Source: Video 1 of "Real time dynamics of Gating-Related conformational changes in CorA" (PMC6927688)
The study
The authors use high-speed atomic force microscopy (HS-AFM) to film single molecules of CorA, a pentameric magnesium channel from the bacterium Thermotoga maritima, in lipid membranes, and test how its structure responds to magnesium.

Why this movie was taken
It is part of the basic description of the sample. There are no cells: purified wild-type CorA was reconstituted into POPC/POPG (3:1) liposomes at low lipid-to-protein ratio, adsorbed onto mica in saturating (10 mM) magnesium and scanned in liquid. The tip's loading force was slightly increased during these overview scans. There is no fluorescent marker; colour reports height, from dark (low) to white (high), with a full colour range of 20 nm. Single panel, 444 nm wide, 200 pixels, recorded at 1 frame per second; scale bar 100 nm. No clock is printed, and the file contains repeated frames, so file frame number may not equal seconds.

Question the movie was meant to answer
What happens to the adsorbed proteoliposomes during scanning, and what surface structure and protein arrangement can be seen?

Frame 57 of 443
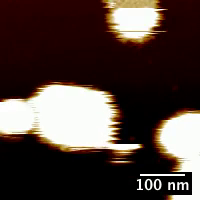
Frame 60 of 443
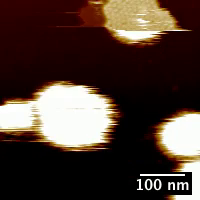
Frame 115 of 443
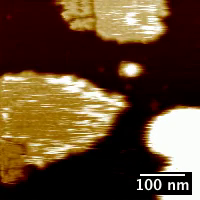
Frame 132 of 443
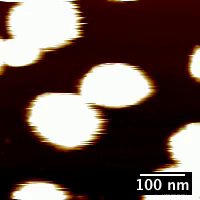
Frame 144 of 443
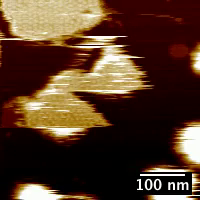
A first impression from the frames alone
Lipid patches lie on the same side of their parent sheets, opposite the trailing smears. SEEN: in each main example (frames 60, 76, 144-163, 163-188, 288-301) the smooth patch that later fills lies on the flank opposite the trailing smears of tall vesicles. The lower patch lies between two sheets, so it also has a sheet on its other side. ESTABLISHED: smears trail where the tip descends, so this flank is probably the one the tip meets first. INFERENCE: lateral tip force may decide where the bilayer tears and protein-poor lipid escapes, or may push the protein lattice downstream so lipid is left behind. Lipid-protein separation would then be partly mechanical. The notes treat patch position as incidental. The sample is small, and at least one isolated disc (144) lies on the other side.

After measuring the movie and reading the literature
Lipid patches mostly on one side of sheets
In 4 of the 6 cases where a thin skirt of nearly bare membrane appeared beside a freshly burst, protein-packed vesicle, it lay clearly on the left, the side the scanning tip probably reaches first, but these come from only three places and nothing shows that the tip chose the side.

The decisive tests are missing: nobody rotated the scan, ruptured vesicles without the tip, or resolved where they tore. What follows describes one movie.

When a CorA vesicle opens, a tall lattice-packed sheet showing the periplasmic face appears beside a thin, nearly bare bilayer that later fills with channels showing the intracellular face. The first reader noticed that the thin area sits on one side. This holds clearly for 4 of 6 attached patches, at 3 of 6 opened sites.

The file has 74 real scans, each repeated about six times. The isolated, central and two cluster patches lie -6, 14, 0 and 8 degrees from due left. A low band 15-52 pixels wide borders those sheets on the left against 3-5 on the right, so right-hand patches are not simply hidden. The chain patch lies 51 degrees below left and is clipped; the lower-pair patch is left of one sheet but up and right of another. The top sheet has no patch along its visible left flank. Left-right chance is 0.125 for four patches and 0.25 for three sites.

Tip direction is inferred. Edges smear rightward in frames 1-42 and in the measured scans of 342-402, but are nearly symmetric around the openings, for example 8 v 7 pixels at 138.

Mechanism is untested. Pushing of the lattice downstream is not supported: the isolated sheet shows no lasting shift and its patch lies outside the old footprint. Yet it stretched right briefly in frame 66, and the central pair gives opposite answers depending on the region measured. Tearing at the leading face remains possible. Bright streaks are mostly denser on the right, with two reversals, and may be tracking error.

The paper says load opened the vesicles and shows a left-hand patch and its facing in Figure 1a,b, without discussing side. Other published panels show loosely packed or raised areas enclosed by lattice, and Video 2 has areas with the dense sheet to their left, all at unknown scan direction. One-sided opening, with the upper bilayer sliding or rolling down, is described for lipid vesicles. Only the shared direction would be new.

I put a scan-direction effect at 30% and geometry or chance at 65%. Reversing the fast axis over at least ten fresh ruptures would settle it. The use is modest: a caution about overview scans, not CorA biology.

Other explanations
1. Chance or vesicle-specific weak points and adhesion (65%). For: p=0.25 for 3 sites, 0.125 for 4 patches; one-sided opening is described for lipid vesicles (PMC2680641). Against: tight bearings in the 4 clear cases.

2. Tip tears the leading face and membrane escapes there (about 22%). For: bearing. Against: no tear site resolved. If the slow scan is bottom to top, first contact is bottom-left, yet the clear bearings are near due left.

3. Tip pushes the lattice downstream, leaving lipid behind (about 8%; not supported, not excluded). Against: isolated centroid x 133.3-136.7 before and 135.9-139.1 at frames 72-102, so no lasting shift; the patch lies outside the old footprint; boxed cluster lobes shift left, 109-110 to 97-99 and 106 to 100, although windows and merging lobes limit this. For: a transient rightward stretch of the isolated sheet in frame 66 (x 142.1, tail to x 198). The central pair is contradictory: whole sheet 84.3 to 76-83, but its lower body alone 62.5 to 66-73, with a drifting field (reference vesicle edge 176 to 178-182). It also moves up 14-23 px in that box while the reference moves up 3-6.

4. Right-hand patches hidden or swept away (artefact, 5%). Hidden is unlikely (3-5 px border). Sweeping away is possible: the strip and discs vanish, but they were detached.

5. Field framing. It clips the chain and the early central patch. With the field moved, the central patch is in view and still left (frame 198, bearing 9).

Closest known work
PMC6927688 (source; opened, passages and Methods): same sheets and patches, opening by load, two exposed faces. New: measured patch bearing against inferred scan direction.

PMC2680641 (Reimhult 2009; opened, passages), the nearest mechanism: reviews AFM evidence that the upper bilayer slides down beside the lower one or rolls over from one side. Same: adjacent areas, possibly of opposite facing, from one-sided opening. Differs: pure lipid on silica, no test of scan direction in the passages read. What is left as new is only the shared direction in 4 of 6 patches. It cites Jass 2000 and Dimitrievski 2006 (imaging and manipulating vesicles by an AFM tip), which I did not read and which could already contain a directional effect.

PMC9097520 (opened, passages): giant vesicles give heart-shaped or circular patches on glass. Same: asymmetric patches. Differs: no tip, no protein, micrometre scale.

PMC7496922 (abstract only): HS-AFM tip disrupts weak binding. Same: tip effect. Differs: no vesicles.

PMC1861791 (Hamai 2007): not in the open collection.

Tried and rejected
Could not be run: scan rotation, tip-free rupture control, locating the tear. Downstream pushing: no lasting shift in the isolated vesicle, a transient +5.7 px at frame 66, contradictory central result; not supported but not excluded. My earlier 'under 3 px' statement omitted frame 66 and is withdrawn. Rejected: right-hand patches hidden by smear. Not counted: frames 384-438, which revisit cluster, central and lower fields. Streak asymmetry is suggestive only, with two reversals. Heights were compared as colour sums, not calibrated nm. Videos 2 and 3 gave no rupture test.

